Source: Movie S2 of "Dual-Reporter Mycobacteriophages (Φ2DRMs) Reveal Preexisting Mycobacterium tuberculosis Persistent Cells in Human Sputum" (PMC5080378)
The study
The authors build phages that deliver two fluorescent reporter genes into M. tuberculosis, and use them to study differences between individual cells and persisters, the rare cells that survive an antibiotic without being genetically resistant.

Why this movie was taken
To follow individual cells under a bactericidal drug. M. tuberculosis was infected with the phage Φ2DRM9 for 12 h, loaded into a microfluidic device and treated with isoniazid (INH, 1 µg/ml, 20 times the MIC). Green is mVenus, driven by the constitutive phage L5 promoter; it shows that the reporter was delivered and expressed. Red is tdTomato, driven by the promoter of the stress gene dnaK. Cells with both signals can look yellow to orange. The single panel appears to overlay fluorescence on bright field. The printed clock runs from 00.01 to 72.51 hours in 87 frames, so about 50 min per frame on average; the paper gives imaging intervals of 15 or 30 min. No scale is given.

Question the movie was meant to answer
How do the green and red signals of individual cells change during INH treatment, and does a cell's dnaK reporter signal relate to its fate?

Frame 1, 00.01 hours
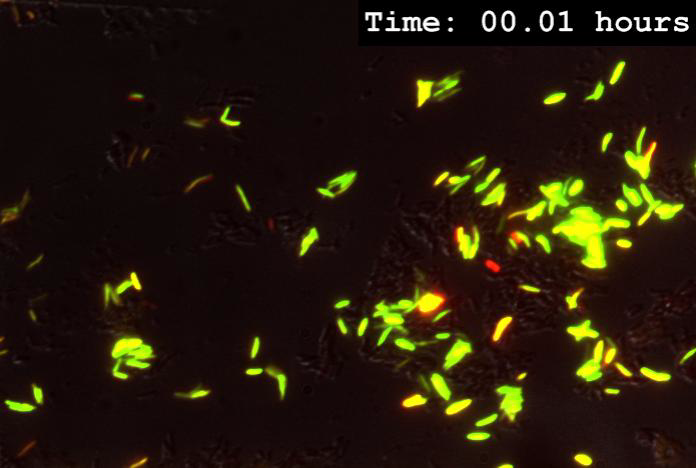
These are *M. tuberculosis* rods, slow growers (about a day per division in rich medium) sealed in a waxy mycolic-acid envelope. Isoniazid attacks the making of that envelope: the cell's own catalase-peroxidase KatG activates the prodrug, and the resulting INH-NAD adduct blocks InhA, so mycolic acid synthesis fails and mainly growing cells die. The phage has injected two reporters. mVenus from the L5 promoter shows that a cell received the DNA and could transcribe and translate it; tdTomato reports activity of the promoter of *dnaK*, the Hsp70 chaperone gene that responds to misfolded protein. Both proteins are probably long-lived, so brightness records past expression as well as current activity.

As treatment starts, the population is already heterogeneous. Most labelled cells, single or in tight clumps, are strong in mVenus with varying tdTomato, while a few are dominated by tdTomato, including one short rod in the close-up with almost no visible mVenus. The drug has had almost no time to act, so this spread probably reflects differences in physiology, phage dose or infection stress. Many neighbouring bacilli show no reporter signal; they may be uninfected, inactive or dead. The test is whether *dnaK* reporter level now, or its later rise, goes with survival.

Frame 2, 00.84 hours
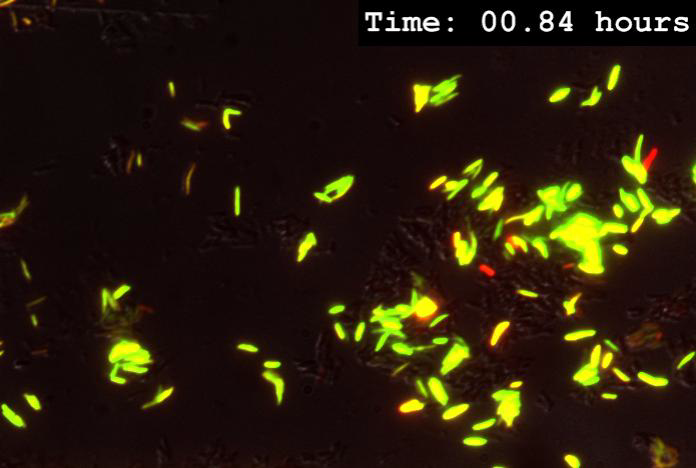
Under an hour of isoniazid is a small fraction of one *M. tuberculosis* division cycle, and the bacilli show no clear growth, division or lysis. Existing mycolic acids still cover the cells even if InhA is already being inhibited, so visible envelope failure would not be expected yet. Most labelled cells keep both reporters. A few mVenus-rich clumps look slightly richer in tdTomato, which could be continued *dnaK* promoter activity or maturation of protein made before treatment, but one interval cannot separate that from focus changes.

The short tdTomato-dominated rod persists, still with almost no mVenus, so its state is stable so far. A faint tdTomato rod now lies beside the largest clump; it may have switched on the reporter or drifted in. Several bacilli have turned, and a star-shaped cluster has given way to a single rod, probably because loosely held cells shifted in the flow. Disappearance alone therefore cannot be counted as death.

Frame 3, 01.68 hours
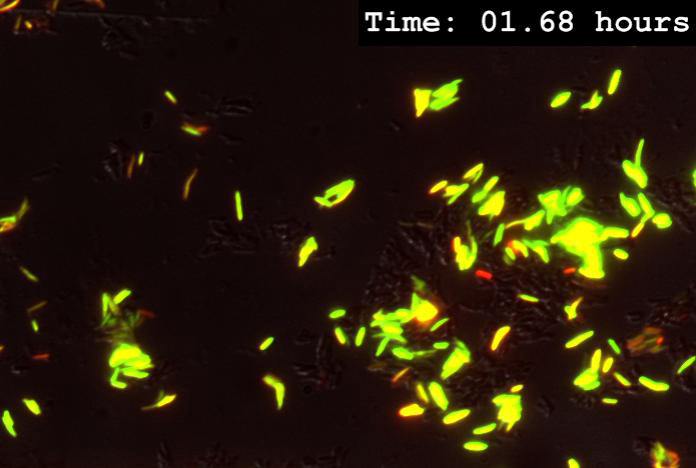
At 1.7 hours the bacilli still show no clear growth, division or lysis, but reporter is rising in some weakly labelled cells. The faint tdTomato rod beside the largest clump has stayed in place and brightened. A rod near the left edge, only a bare outline at the start and barely glowing at 0.8 hours, now shows more than twice that tdTomato with little mVenus. Its outline was already there, so it probably switched on the reporter rather than drifting in. The dim members of the left-hand clump gain both reporters. These cells may be inducing *dnaK* as proteins misfold, or still expressing phage DNA delivered during the 12 h infection; with so little drug exposure, isoniazid need not be the cause. The brightest mVenus cells are at the ceiling of the display, so they cannot rule out a general brightness or focus change.

The short tdTomato-dominated rod keeps its signal. Another strongly tdTomato-positive rod, against an mVenus clump, has vanished, as have several mVenus cells elsewhere. Because cells of both reporter types were lost within one interval, without visible fading or debris, detachment in the flow is more likely than drug killing.

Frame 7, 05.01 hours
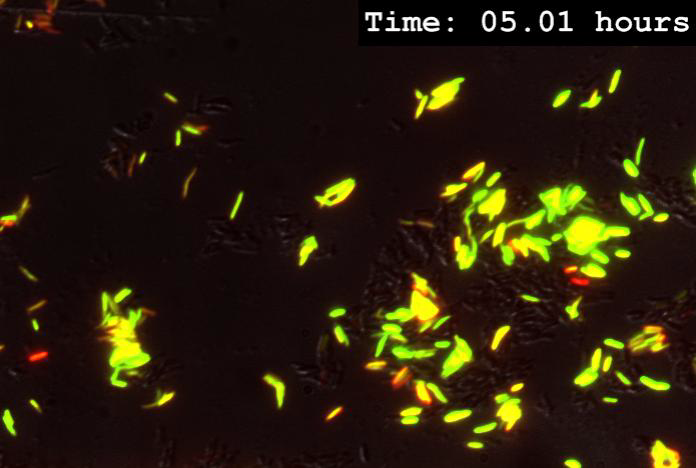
At five hours of isoniazid, several bacilli are still accumulating reporter protein. The rod near the left edge, an unlabelled outline at the start, has become one of the brightest tdTomato cells by 3.3 hours, with little mVenus, and stays so. The formerly dim upper members of the left-hand clump brighten step by step in both reporters, as does a second dim clump. Because the constitutive reporter rises too, much of this probably reflects late phage expression: in the authors' companion movie of infected cells, mVenus first appears at about 7 hours on its clock and is still climbing beyond 13. Only the mainly tdTomato gains hint at extra *dnaK* promoter activity, and isoniazid need not be its cause. Blocking mycolic acid synthesis does not directly stop transcription or translation.

The short tdTomato-dominated rod vanished early in this interval, so its fate is unknown. Another tdTomato rod appeared dimly beneath the largest clump and then brightened, through induction or as cells above it left. That clump lost part of its mass, exposing separate rods, and several mVenus cells disappeared without prior fading, which fits detachment better than lysis. No growth or division is clear.

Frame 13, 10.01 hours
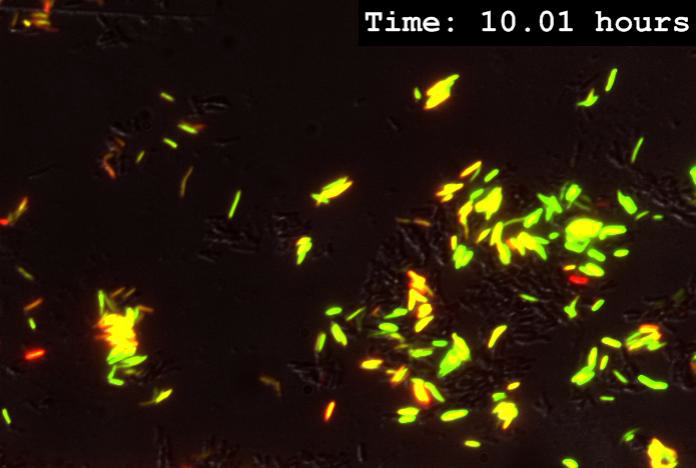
At ten hours of isoniazid, the *dnaK* reporter gains ground in some bacilli, while others keep their earlier balance. The area dominated by tdTomato has roughly doubled since the start of treatment. The left-hand clump, the compact clump at the top and several dim rods in the upper left look richer in tdTomato, while many mVenus-rich rods show no visible shift in balance. This selectivity suggests some cells are accumulating tdTomato, perhaps from protein stress, though late phage expression, slow maturation or loss of overlying mVenus cells could contribute. The far-left tdTomato rod stays bright and begins to gain mVenus, so it is still making or maturing protein. The tdTomato-dominated rod beneath the largest clump also persists.

A labelled rod enters the right-hand group around 7.5 hours and settles beside a branched cell about two hours later, directly showing that bacilli move here. Clumps thin stepwise, exposing separate rods. One bright bent group loses part, then abruptly its remaining bright cell by 9.2 hours, leaving a dim, tdTomato-tinged rod; detachment from a neighbour or sudden leakage of reporter after envelope failure could each explain this. No growth or division is clear, and death cannot yet be assigned.

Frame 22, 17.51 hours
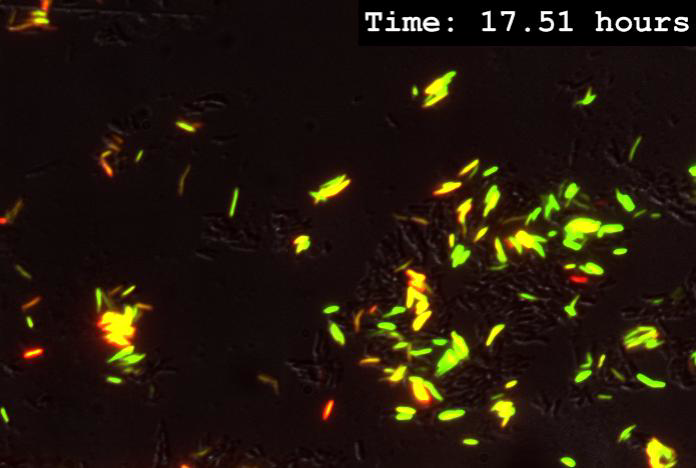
By 17.5 hours of isoniazid, neighbouring bacilli have diverged: some lose reporter protein while others still accumulate it. The far-left rod gains mVenus steadily on top of bright tdTomato, and a dim rod at the upper right of the left-hand clump begins to brighten in both reporters without moving. These cells are therefore probably still synthesizing protein well into treatment, when expression left over from infection should be tailing off.

In the lower right group, by contrast, an upright mVenus rod narrows and dims to a faint, bent cell, and the star-shaped cells near the largest clump also fade. Because loss is patchy, bleaching alone is an unlikely cause. Proteins may be leaking through a weakened envelope or being degraded without replacement, although loss of overlying cells could mimic this.

Detachment clearly continues. The rod that had settled beside the branched cell shifts around it by 11.7 hours and is gone by 12.5, and clumps lose members in steps. Dim tdTomato-rich rods become visible left of the central group, through induction or exposure. Strongly tdTomato-rich rods persist, including the one beneath the largest clump, but so do many mVenus-rich cells, and persistence of signal does not establish viability. No growth or division is clear, so *dnaK* reporter level cannot yet be tied to fate.

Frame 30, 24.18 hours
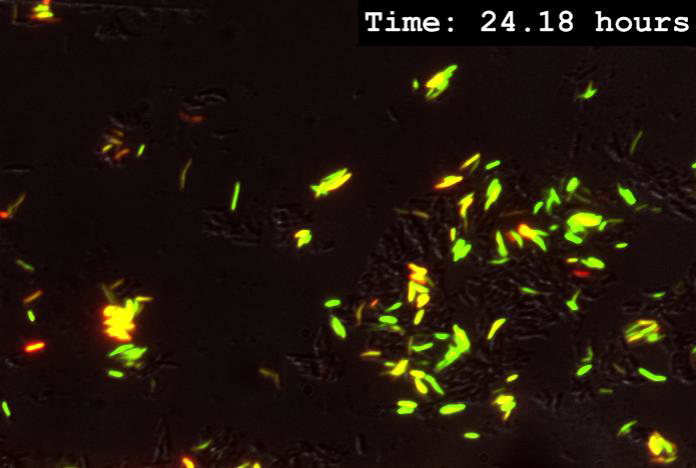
By 24 hours, roughly one normal division cycle, the bacilli still show no clear growth or division, which fits blocked mycolic acid synthesis, though there is no untreated comparison here. A few cells keep adding reporter: the rod at the upper right of the left-hand clump nearly doubles in tdTomato and mVenus, and the far-left rod reaches its brightest mVenus. Protein synthesis has probably continued in these cells through the first day of isoniazid.

Other cells are lost mostly in single steps, regardless of reporter balance. The strongly tdTomato-dominated rod left of the lower central clump vanishes between 19.2 and 20 hours, as does the tdTomato-rich part of that clump, while mVenus-rich neighbours remain. A bright dual-labelled cell in the upper left disappears by 20.8 hours, leaving a dim tdTomato rod. Because a tdTomato-rich tip already protruded there, this is more likely an exposed neighbour than a converted cell. Detachment or rapid lysis could explain these losses.

Still others fade more slowly. An mVenus rod beside the largest clump thins and dims, and the tdTomato rod beneath that clump weakens, perhaps through leakage or protein turnover, or a focus change. High *dnaK* reporter signal therefore does not by itself ensure that a cell remains.

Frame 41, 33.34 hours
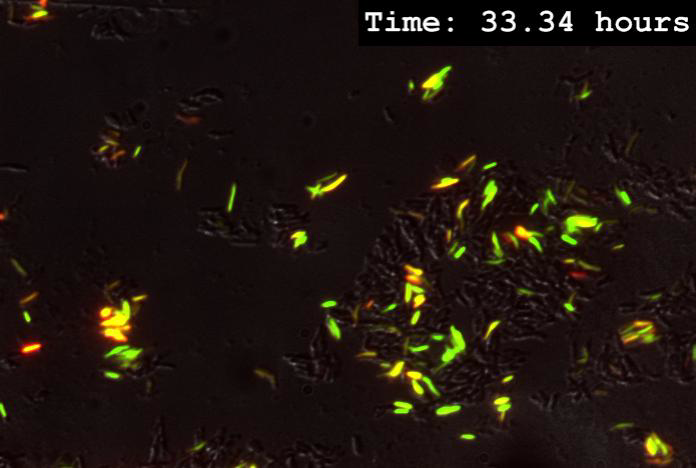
The bacilli now lose reporter in two ways, abruptly and gradually, and neither looks confined to one reporter balance. Beside the tdTomato rod beneath the largest clump, a plump mVenus cell stays bright until 25.8 hours, but by 27.5 only a thin, dim rod lies there. Above that clump, another bright mVenus cell gives way to faint rods between 28.3 and 30 hours. Such sudden loss fits failure of an envelope short of mycolic acids, which would spill cytoplasmic protein and leave the wall behind, although a departing cell could expose dim neighbours.

Elsewhere, mVenus rods at the upper right and far left fade slowly to dim, yellow-brown forms. mVenus probably falls faster than tdTomato there, so the changed balance need not mean *dnaK* induction. Other mVenus rods vanish without remnant, and the bright left-hand clump sheds cells after 30 hours, consistent with detachment or lysis.

Both tdTomato-dominated rods remain, the far-left one bright, but so do many mVenus-rich cells. No labelled cell clearly grows or divides.

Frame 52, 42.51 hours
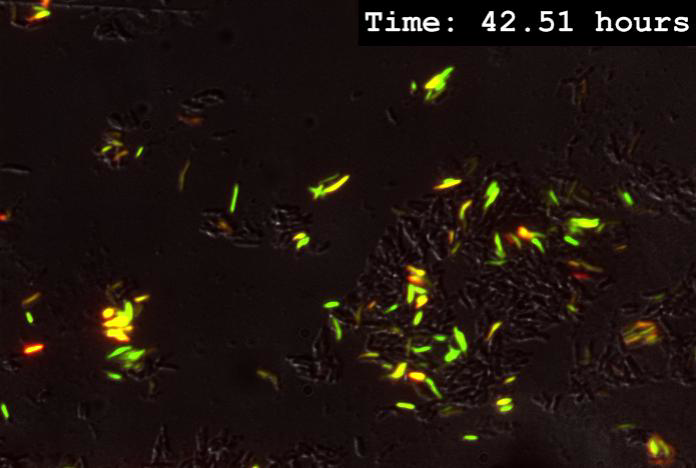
At 42.5 hours isoniazid is emptying more bacilli, and these losses look increasingly like envelope failure. A plump, well-separated mVenus rod below the central colony stays bright until 38.3 hours, then becomes a dim, yellow-brown rod in the same place by 39.2. Its isolation argues against a departing cell exposing a neighbour: it probably ruptured or became permeable where mycolic acids ran short, spilling most soluble reporter while its wall stayed behind. An mVenus cell in the upper right, already fading, drops to a similar residue between 40.0 and 40.8 hours, and one at the colony's right edge dims in steps from about 39 hours. The residue's orange-brown balance is more easily explained by unequal reporter loss than by new *dnaK* induction.

Other cells fade over hours, including an mVenus rod mid-colony, perhaps by slow leakage. Still others vanish without remnant, so detachment remains possible.

A rod in an unlabelled left-hand group does the opposite, gaining both reporters gradually from about 35 hours without moving. Slow gain in place suggests late reporter expression in a cell still making protein under isoniazid, rather than arrival, though a focus shift could contribute. The two tdTomato-dominated rods persist, but so do many mVenus-rich cells. No labelled cell clearly grows or divides.

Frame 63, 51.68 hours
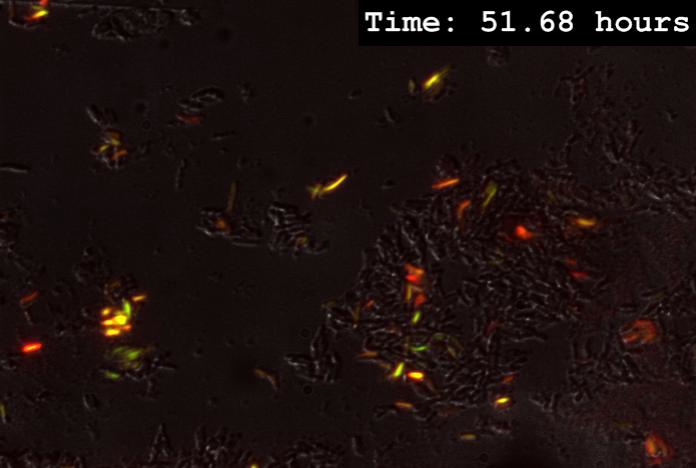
Until 50 hours, isoniazid-treated bacilli keep failing one by one. In a V-shaped mVenus pair in the lower colony, one member dims abruptly between 45.8 and 46.7 hours and its partner between 48.3 and 49.2, each leaving a faint rod. A slight shared dimming accompanies the first loss, but most cells do not fall so far and this one does not recover. The lower cell of a pair at the colony's base fades in steps and is almost gone by 49.2, while its partner stays bright. These staggered losses fit independent envelope failure.

Between 50.0 and 50.8 hours, mVenus drops by about 60% in a typical cell across the whole field and continues down more slowly to 51.7, while tdTomato in the tdTomato-rich cells hardly changes and the unlabelled bacilli keep their outlines. Separate cells are unlikely to rupture so synchronously and spill mainly one soluble reporter, so reduced mVenus excitation or detection is the likelier cause. The fall differs between cells, however, so a shared chemical change that quenches mVenus is possible.

The newly tdTomato-dominated cells are therefore mostly unmasked by mVenus loss, not newly inducing *dnaK*. Several bright cells, especially in the left-hand clump, retain mVenus, perhaps because they started with more. Survival cannot be read from this shift, and no labelled cell clearly grows or divides.

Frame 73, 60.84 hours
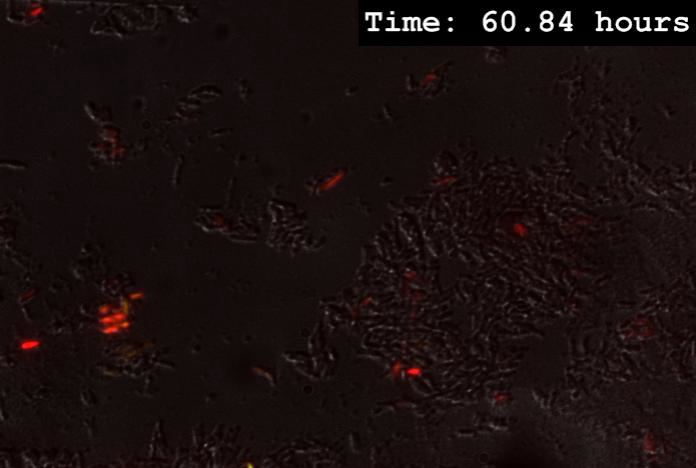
At 60.8 hours the isoniazid-treated bacilli are losing reporter without being replaced: mVenus fades over hours almost everywhere, and tdTomato then weakens in many colony cells. Most stay in place with outlines intact, so detachment cannot explain this. mVenus lasts longest in the brightest cells, the left-hand clump and the dual-labelled rod at the colony's base, until a second steep, shared drop after 59.2 hours. One rod at the bottom edge still shows mVenus, so detection is not wholly lost.

Such synchrony still points to a shared cause, such as weaker excitation, bleaching or a chemical change that quenches mVenus. Cells that no longer make protein could not replace what is lost, and leakage or turnover probably adds to it.

The base rod becomes tdTomato-dominated through mVenus loss, not clear *dnaK* induction. The far-left tdTomato rod stays bright, while the tdTomato-dominated cell in the upper colony dims. Strong *dnaK* reporter signal therefore outlasts mVenus in some cells, but none clearly grows or divides, so survival remains unproven.

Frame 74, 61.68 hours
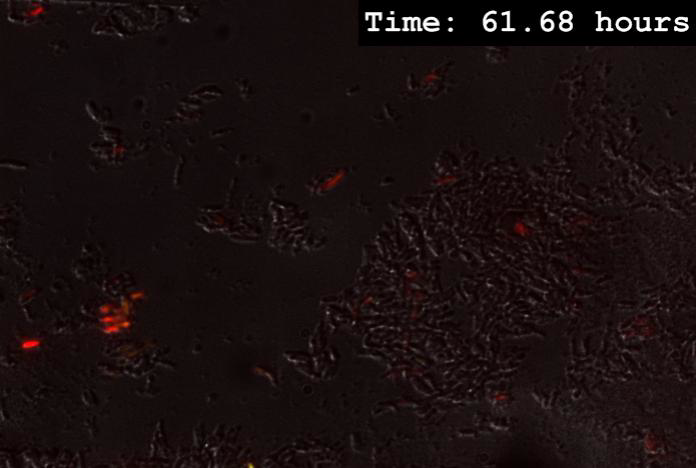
Isoniazid-treated bacilli now lose one of the brightest *dnaK* reporter cells. The strongly tdTomato-positive rod at the colony's base loses nearly all its signal within this 50-minute interval, and the dimmer tdTomato cell touching it loses much of what remained. Losses elsewhere in the same interval are also confined to single cells: one cell on the right side of the left-hand clump falls by about 40%, and most tdTomato leaves the upper-left clump apart from one rod. The far-left rod, the upper-colony cell and most of the left-hand clump change little, so this differs from the earlier shared fall in mVenus.

Faint tdTomato remains at both base positions, and the surrounding bacilli keep their arrangement. This fits two envelopes failing where they lay and spilling most of their soluble protein. Their shared timing could mean that they were sister cells with a similar history, or that one failure disrupted the other. Joint detachment exposing dim cells beneath remains possible.

If the base rod did rupture, strong *dnaK* reporter signal persisting late into treatment marked a stressed cell that still failed, not a protected one. Its slow loss of mVenus beforehand was not specific to it, so it gave no clear warning. No growth or division is visible.

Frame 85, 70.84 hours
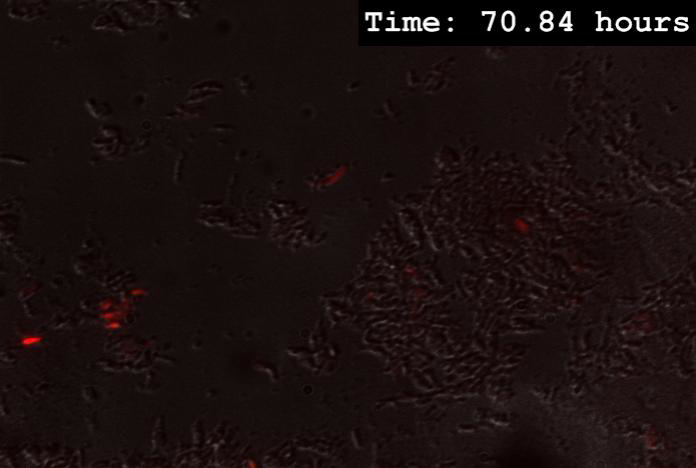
Isoniazid-treated bacilli keep failing one at a time, now visible mainly as sudden loss of the *dnaK* reporter. tdTomato disappears from the top-left corner by 62.5 hours and from the last rod of the upper-left clump by 63.3, from the colony's top edge by 65.0, from one cell of the left-hand clump by 65.8, from the colony's lower right edge by 66.7, and from the group left of the colony by 68.3. Neighbouring reporter cells persist each time and the surrounding outlines largely remain, so these staggered losses fit independent envelope failure better than bleaching. Detachment of individual cells within clumps remains possible. The remaining cells also dim gradually together, which bleaching or slow turnover could cause.

mVenus has fallen close to background in the left-hand clump and the clump below it, leaving tdTomato dominant without clear new induction.

The far-left rod, the upper-colony cell and the left-hand clump still hold tdTomato. All three were dim when treatment began and filled with reporter in its first hours, whereas the cells of the clump that were already bright at the start have faded. Late expression may mark cells that stayed metabolically active longer, or simply cells with more or newer reporter. Lasting signal suggests intact envelopes, but without visible growth or division these cells are only candidate survivors.

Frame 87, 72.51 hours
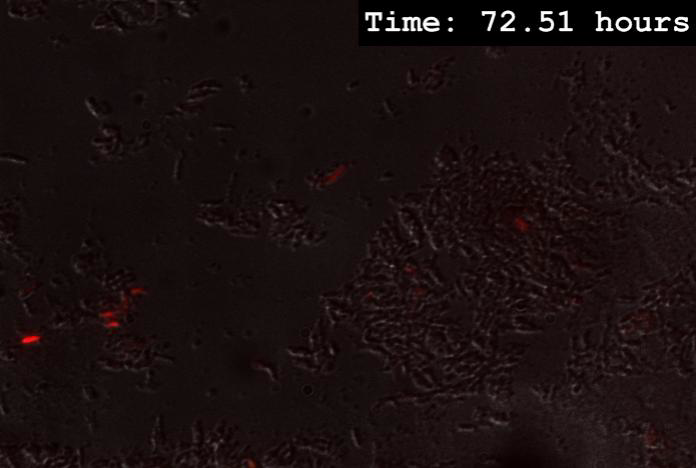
Isoniazid-treated bacilli are still being lost one at a time at 72.5 hours, about three normal division times into treatment. In the left-hand clump, the cell on the upper left side keeps its *dnaK* reporter signal through 71.7 hours, then loses nearly all of it by 72.5, while the cells touching it stay bright. Bleaching or weaker detection would not single out one cell. It probably became permeable and spilled its tdTomato, because faint residue and cell outlines remain there, though detachment from above dim neighbours is possible.

The far-left rod, the upper-colony cell, the rod outside the colony's upper left edge and the rest of the clump hold their tdTomato, so their envelopes are probably still intact. Some strongly tdTomato-positive cells lasted and others failed, so in this movie *dnaK* reporter signal alone does not predict fate. No labelled cell visibly grew or divided; only regrowth after drug removal would show which of these are persisters.

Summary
*M. tuberculosis* activates isoniazid with its own KatG; the drug then blocks InhA and starves the envelope of mycolic acids. Transcription and translation are not direct targets, so cells could still make phage-encoded reporters. At the start the bacilli already differed: most labelled cells were mVenus-rich with varying tdTomato, a few were tdTomato-dominated, and many showed little or none. To about 10 hours some dim cells filled with tdTomato, often with mVenus, through *dnaK* promoter activity or late phage expression. The far-left rod went from a bare outline to bright tdTomato within 3.3 hours, then gained mVenus for most of the first day. Cells also moved and detached.

From about 17 hours losses mounted. Some cells faded over hours. Others emptied within one interval and left a dim rod, such as the isolated cell at 38.3–39.2 hours, which fits envelope failure. mVenus then fell almost everywhere, by about 60% at 50.0–50.8 hours and again after 59.2, probably from a shared imaging or chemical cause. By 72.5 hours tdTomato remained in the far-left rod, part of the left-hand clump and a few other cells. No labelled cell clearly grew or divided.

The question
The movie answers this partly. Signal changes are clear: early gains in some cells (0–10 hours, a few to 24 hours or later), gradual or abrupt loss (17–50 hours), then general mVenus loss. Cells lasting to 72.5 hours were mostly not those brightest at the start. About 17% of the labelled area that was dim at the start but bright by 10 hours still held tdTomato at the end, against about 2% of the area bright throughout. This is compatible with a link between *dnaK* expression, or late protein synthesis in general, and persistence, but it rests on few cells, mostly one clump, and late expression also gives more or newer reporter. Once mVenus fades, only tdTomato cells can be seen, so the comparison is biased. High signal did not guarantee retention: the base rod was bright at 60.84 hours and nearly dark by 61.68. Lasting fluorescence need not mean survival: under isoniazid, an *M. smegmatis* mutant left intact, brightly fluorescent cells, yet its cells did not regrow after washout (PMC5589797). Without regrowth here, survival remains unproven.

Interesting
Bacilli lose reporter by two routes, abrupt emptying and slow fading. Abrupt loss probably marks rupture; fading could be leakage, turnover or bleaching. I am moderately sure the routes differ. Propidium iodide with faster imaging, and an untreated control, would test this.

mVenus falls in separate cells together while much tdTomato stays. I think weaker excitation is likeliest, but the fall differed between cells and mVenus is more acid-sensitive than tdTomato, so acidification is possible. Fluorescent beads, lamp records and a ratiometric pH sensor would separate these.

A few bacilli gained reporter long after treatment began, one beside the left-hand clump at about 14–24 hours and one in an unlabelled group from about 35 hours. They may have stayed metabolically active under isoniazid; regrowth of exactly these cells would be the test. Unlabelled outlines look more extensive late, but much of this is probably better contrast as fluorescence fell and emptied cells became visible, because many outlines keep their places. In *M. smegmatis*, survival under isoniazid followed pulses of KatG, so a *katG* reporter is worth adding.

